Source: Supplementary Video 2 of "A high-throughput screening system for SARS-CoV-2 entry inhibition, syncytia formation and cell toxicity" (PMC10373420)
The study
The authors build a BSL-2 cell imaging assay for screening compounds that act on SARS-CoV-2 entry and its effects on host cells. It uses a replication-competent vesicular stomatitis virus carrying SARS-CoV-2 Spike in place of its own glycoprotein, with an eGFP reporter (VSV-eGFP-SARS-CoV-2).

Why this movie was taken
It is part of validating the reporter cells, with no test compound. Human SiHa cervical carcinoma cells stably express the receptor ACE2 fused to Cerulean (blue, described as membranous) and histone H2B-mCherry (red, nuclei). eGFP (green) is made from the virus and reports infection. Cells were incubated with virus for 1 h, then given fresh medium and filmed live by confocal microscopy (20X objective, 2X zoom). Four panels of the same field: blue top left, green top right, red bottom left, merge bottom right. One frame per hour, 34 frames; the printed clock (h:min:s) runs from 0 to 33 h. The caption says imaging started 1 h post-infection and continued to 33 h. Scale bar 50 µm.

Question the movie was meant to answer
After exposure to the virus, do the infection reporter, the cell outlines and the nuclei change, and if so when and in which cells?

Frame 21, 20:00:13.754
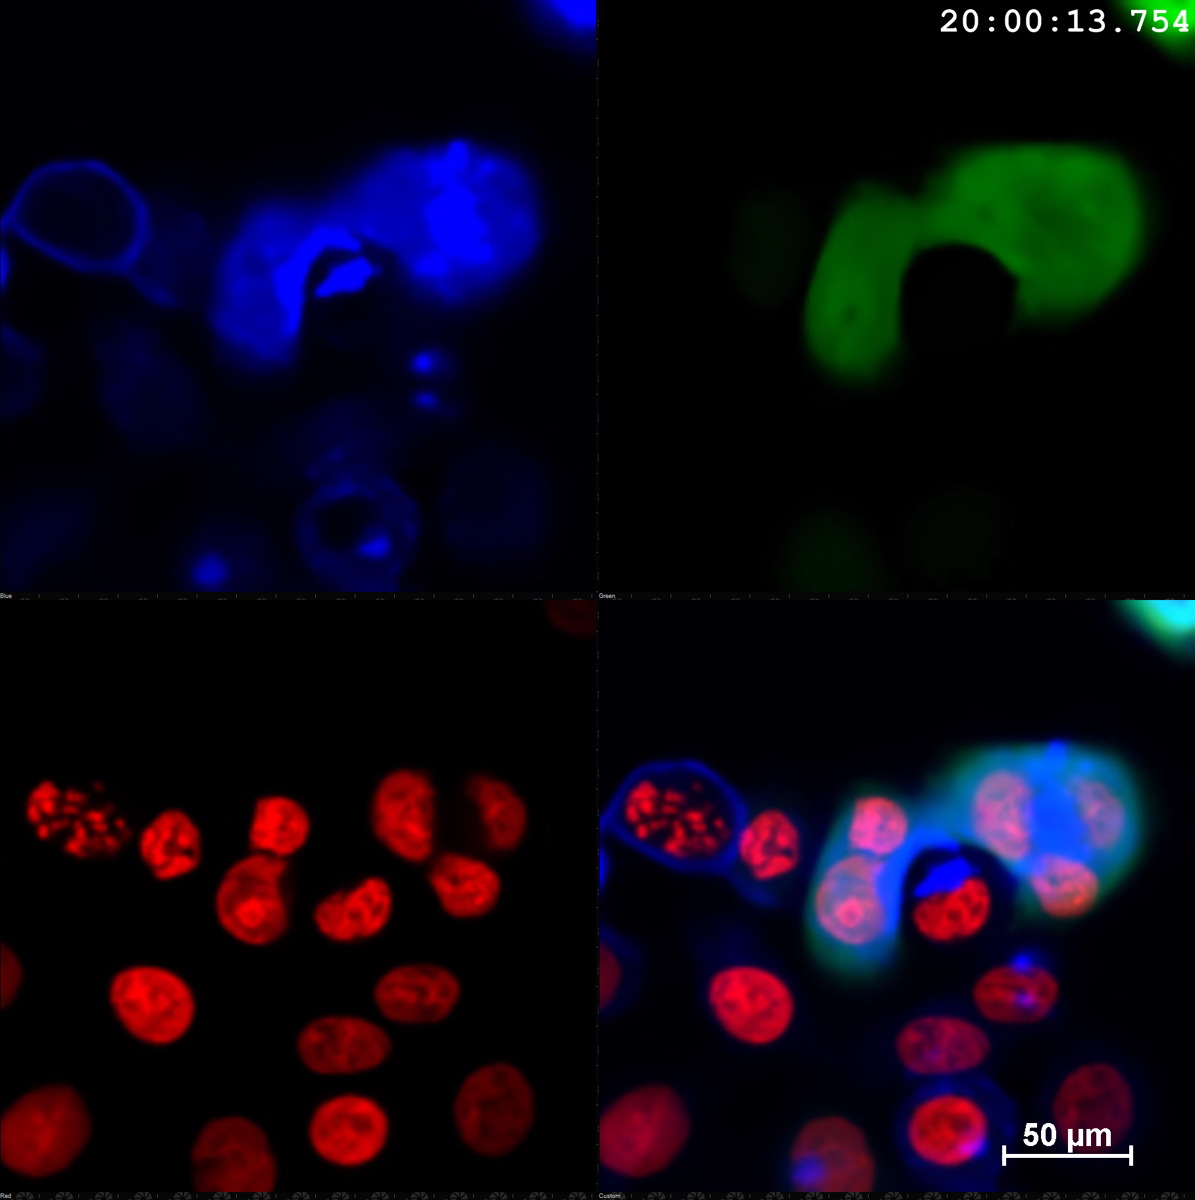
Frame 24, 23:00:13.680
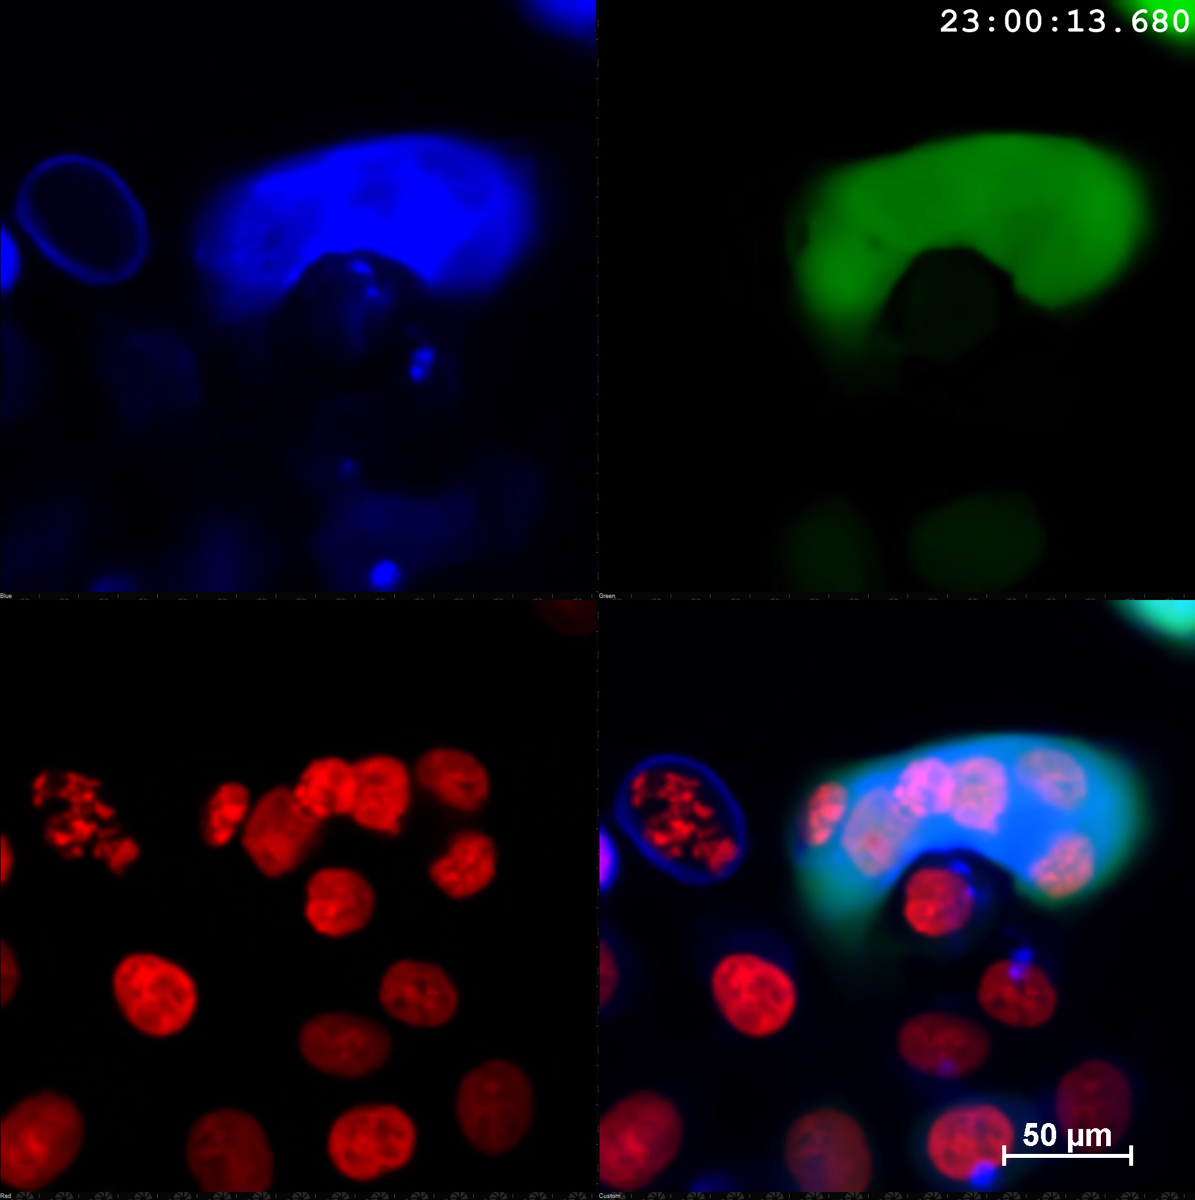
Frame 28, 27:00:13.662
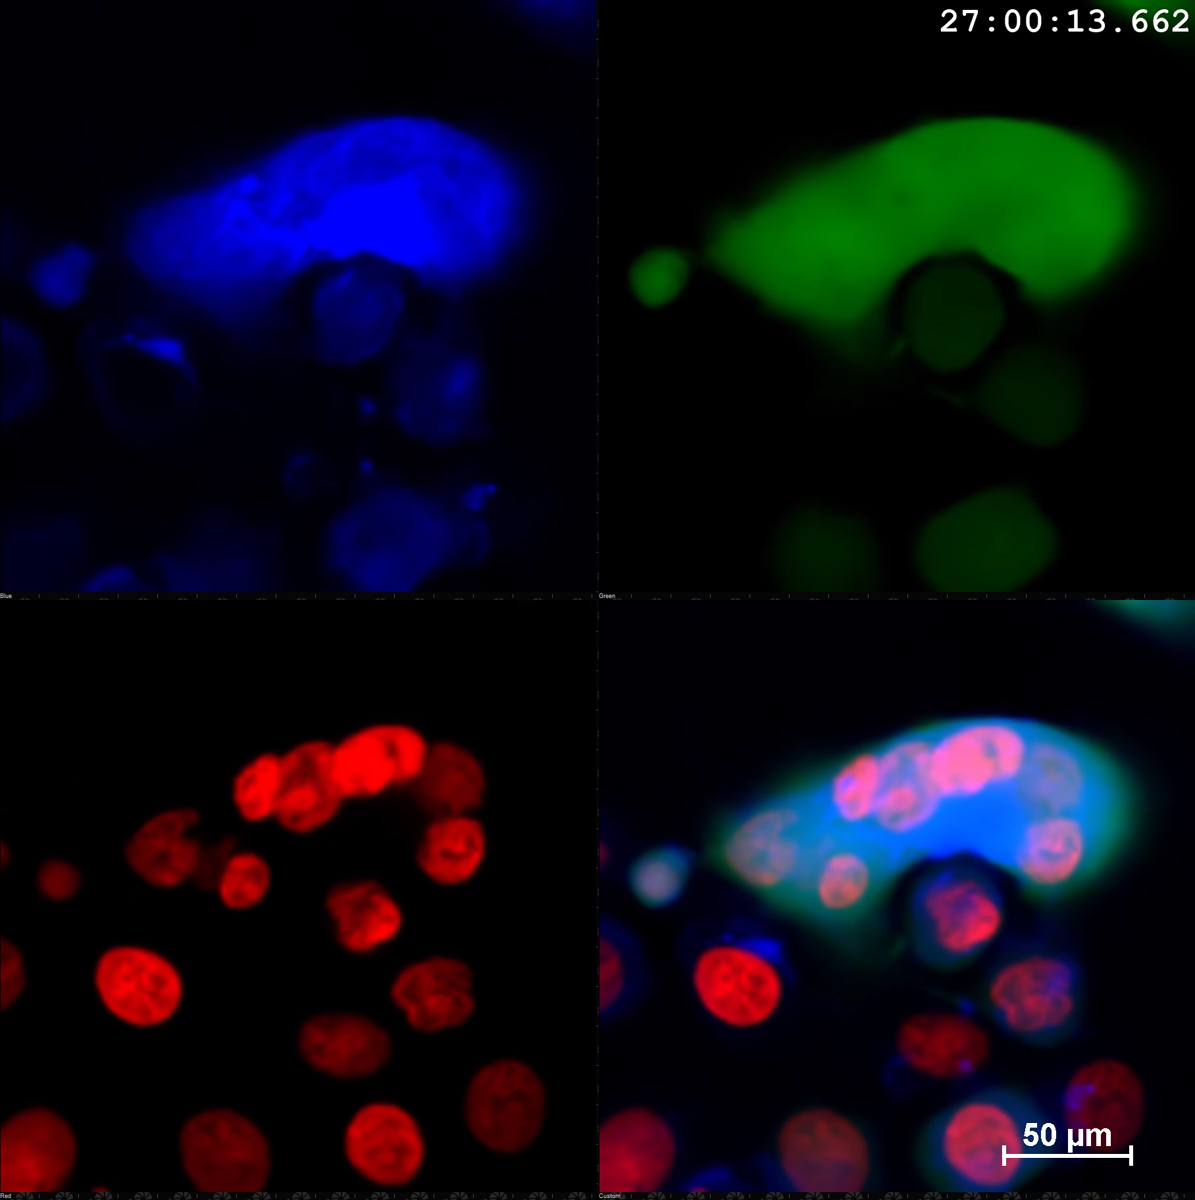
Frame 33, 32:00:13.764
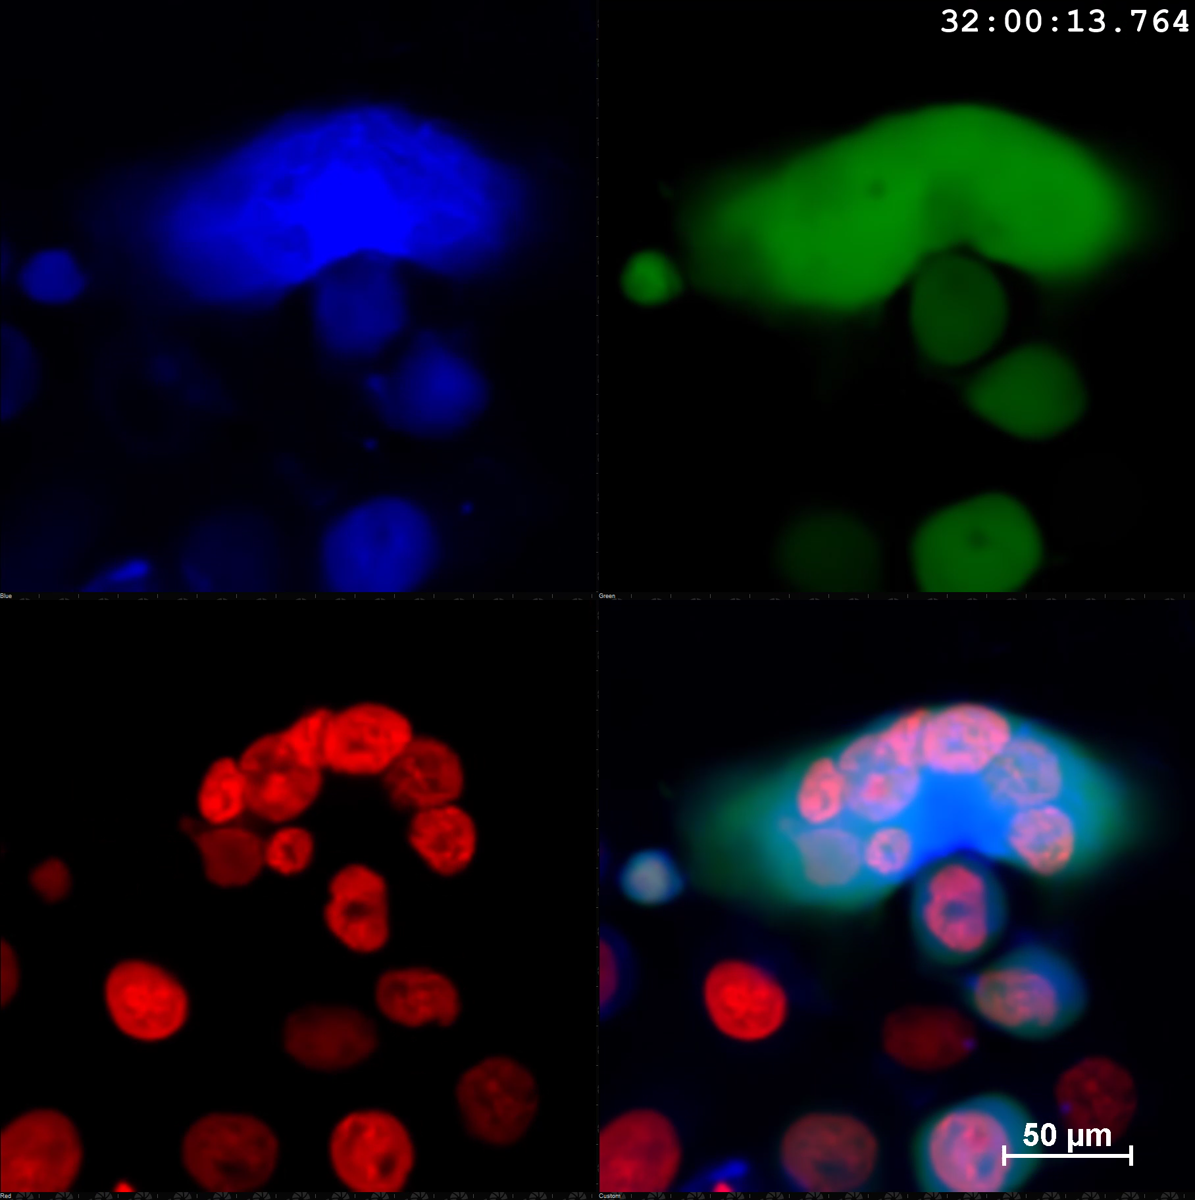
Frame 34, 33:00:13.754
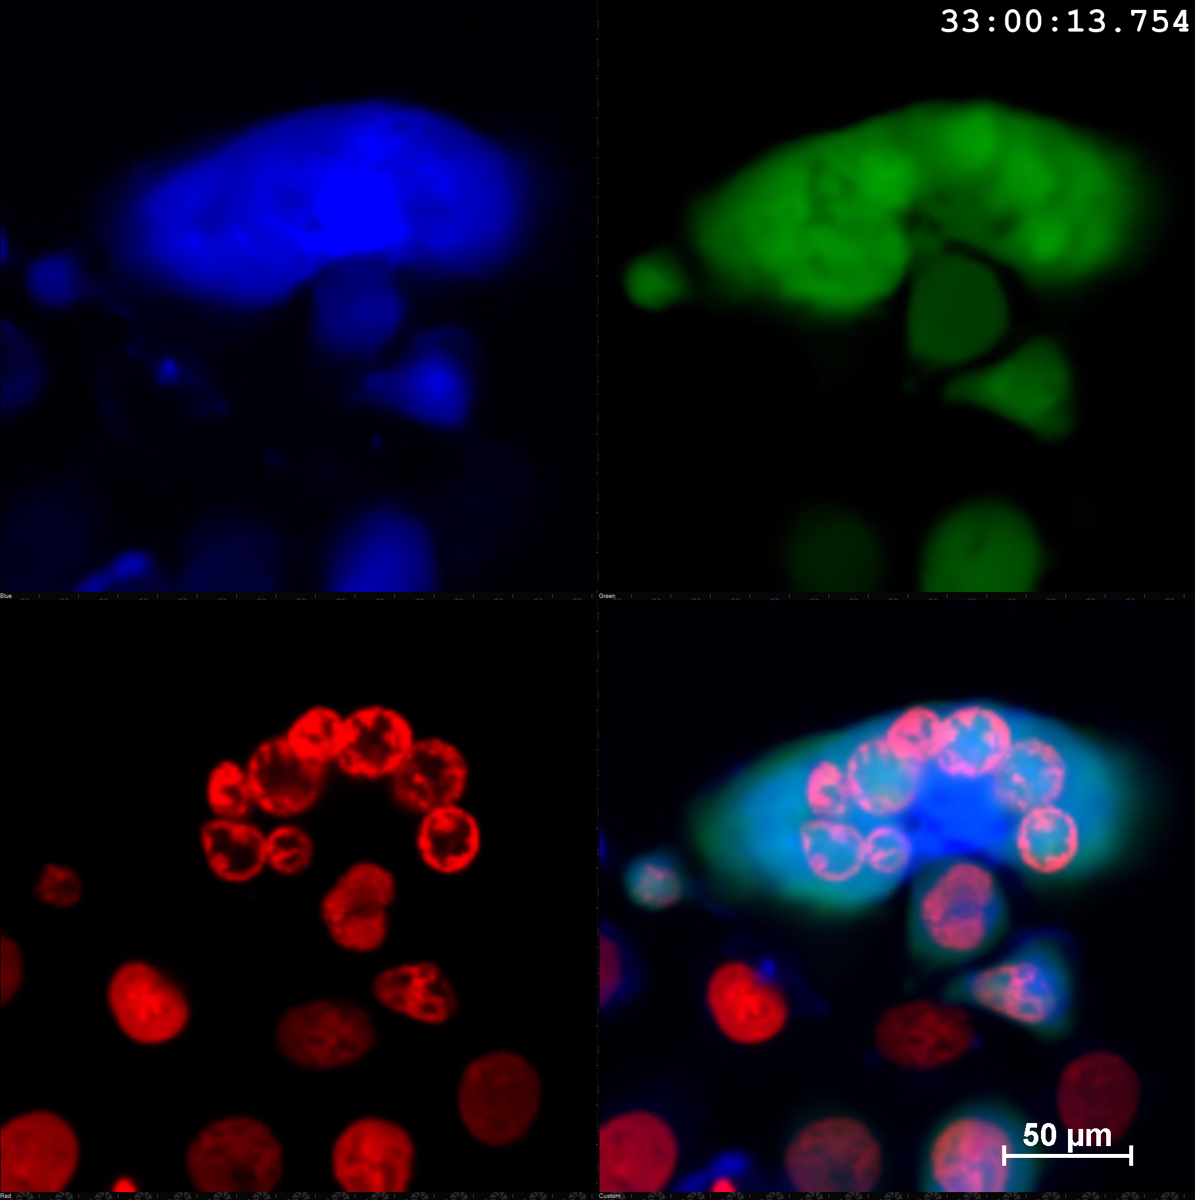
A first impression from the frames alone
Chromatin collapses together in nuclei of different origin, cycle history and time of joining. Frames: at 32 h the syncytial nuclei have textured interiors; at 33 h all of them have coarse clumps and rims, while eGFP-dark cells keep evenly filled nuclei. The group mixes nuclei that joined at about 18, 20, 23 and 26-27 h, including products of a very long mitosis. Time since each nucleus met infected cytoplasm therefore does not set the moment of collapse. Established: fused cells can share cell-cycle and apoptotic signals, and HIV Env syncytia make an abortive prophase entry before apoptosis (PMC4558497). Inference: a shared cytoplasmic switch. Hourly sampling could hide a wave crossing the syncytium, which would help locate its source.

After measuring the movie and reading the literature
All nuclei of one giant cell condense together
In the last hourly frame all eight nuclei of the one virus-made giant cell in view had pulled their chromatin into rims and clumps, whatever the hour they had joined, but one of four separate infected cells and a pinched-off fragment changed in the same hour, and no test of the cause was made.

What could not be tested comes first: there is one syncytium, its collapse is seen in one frame, and no death or cell-cycle marker, z-stack or faster film exists. Cause and mechanism are therefore untested.

The event itself is real. At 32 h the eight nuclei of the syncytium have ordinary uneven interiors; one hour later all eight show rims and clumps, six strongly and two overlapping ones (D, E) more weakly. Interior variation rose in 8 of 8, without build-up at 31 h. Three eGFP-dark nuclei in the plane stayed free of rims, though one gained some texture (0.06 to 0.13) and one lost it (0.15 to 0.08), so the index has focus noise smaller than most of the effect. The eGFP of the syncytium became patchy in the same frame.

The nuclei had different histories: some were infected before fusing, others were drawn in at about 20 and 22-23 h, and two came at 26-27 h from a cell that had sat in mitosis for about a day. Within this syncytium, joining time did not set the hour of collapse. That part of the first reader's argument stands.

A switch confined to shared cytoplasm is less secure. One of four unfused infected cells clumped in the same hour, from an already uneven state; three did not, but all four were dimmer and perhaps infected later. A small fragment of the mitotic cell, pinched off at about 27 h, also clumped (0.05 to 0.28). Its separation is clear only around frames 28-31; later the gap fills with faint eGFP. Common timing could reflect shared cytoplasm, a clock set earlier, local stress, or late infection ending in several bodies. A wave crossing in under an hour would look the same.

The best reading is late virus-induced condensation on the way to death. Death is inferred. Abortive mitotic entry is less likely, as no nuclear fusion is seen.

None of five other movies opened repeats it, but they end near 24-25 hpi. Their syncytia are mostly smooth, with isolated higher values in Videos 4 and 9. One unfused infected nucleus in Video 1 showed a similar change by eye.

The source paper prints this frame in Fig. 3 and comments only on fusion. The nearest opened work shows Spike/ACE2 syncytia dying as units (PMC8384103), HIV Env syncytia doing so by another route (PMC4558497), and VSV condensing chromatin in single cells (PMC8310316). What is left is one live example of nuclei of mixed joining time condensing in one hour: a new case of a known kind.

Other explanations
1. Abortive prophase / CDK1 entry (about 10%). For: rim clumps resemble prophase; HIV Env syncytia do this (PMC4558497). Against: the fragment changes too; no nuclear fusion is seen, whereas the HIV route involves it; that route runs through p53, which HPV16 E6 suppresses in SiHa (established knowledge). Untested.
2. Abrupt ionic, ATP or permeability collapse, compacting chromatin physically or as a lytic-type end (about 15%). For: eGFP redistributes in the same frame; Spike/ACE2 syncytia end lytically with ATP loss (PMC8384103). Against: eGFP is retained, outline intact. Untested.
3. Local or late-culture stress hitting infected material together (about 10%). For: one unfused cell and the fragment change in the same hour. Against: three of four unfused eGFP+ cells and the dark cells do not clump. Differing infection age (dimmer eGFP) could explain those cells too.
4. Focus, gain or display artefact (about 3%). For: one dark nucleus gained texture. Against: voids and rims appear only in infected material.
5. Fast wave or independent nuclear timers within the hour. Hourly frames cannot separate these from a single switch. Fully independent, widely spread timers are unlikely with 8 of 8 in one interval and none earlier.

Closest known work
Nearest: PMC8384103 (opened), Spike/ACE2 syncytia dying by caspase-9/GSDME pyroptosis, with time-lapse. Same fusogen and receptor; different: Spike only, no VSV, rupture; passages read give no nuclear timing.
PMC4558497 (opened): HIV Env syncytia; nuclear fusion, abortive prophase, p53/mitochondrial apoptosis, and 'contagious apoptosis' passed by fusion. Same: fused cells die as a unit. Different: virus, cell type, nuclear fusion first; passages read give no per-nucleus timing against joining time.
PMC2423469 (opened): HIV Env syncytia scored for apoptotic chromatin condensation in fixed cells.
PMC8310316 (opened): live VSV-infected unfused Vero cells condense chromatin before permeabilising; no syncytia.
PMC11237086 and PMC13500464: search listing only. PMC11637436: word search gave no match; not used.
Left as new: a single live example in which nuclei that joined about 6 to 15 h earlier condensed in the same hour.

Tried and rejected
First segmentation failed on a panel-size mismatch, fixed; it merges adjoining nuclei, so hand-placed discs were used. Focus/gain artefact judged unlikely, with the caveat that one dark nucleus rose 0.06 to 0.13. An eGFP threshold as sole cause is undecided: at 33 h the unfused cell that collapsed had eGFP 88, and one that did not had 71 (81 an hour earlier). Nuclear-to-cytoplasmic eGFP showed no clear shift (125/117 to 128/124), so no nuclear-envelope leakage is claimed. Blue is partly saturated in the syncytium and was not used. The texture index reaches about 0.30-0.33 on nuclei in Video 9, where mitotic or fragmented nuclei are visible, so it can detect clumped chromatin; it is not specific to death.

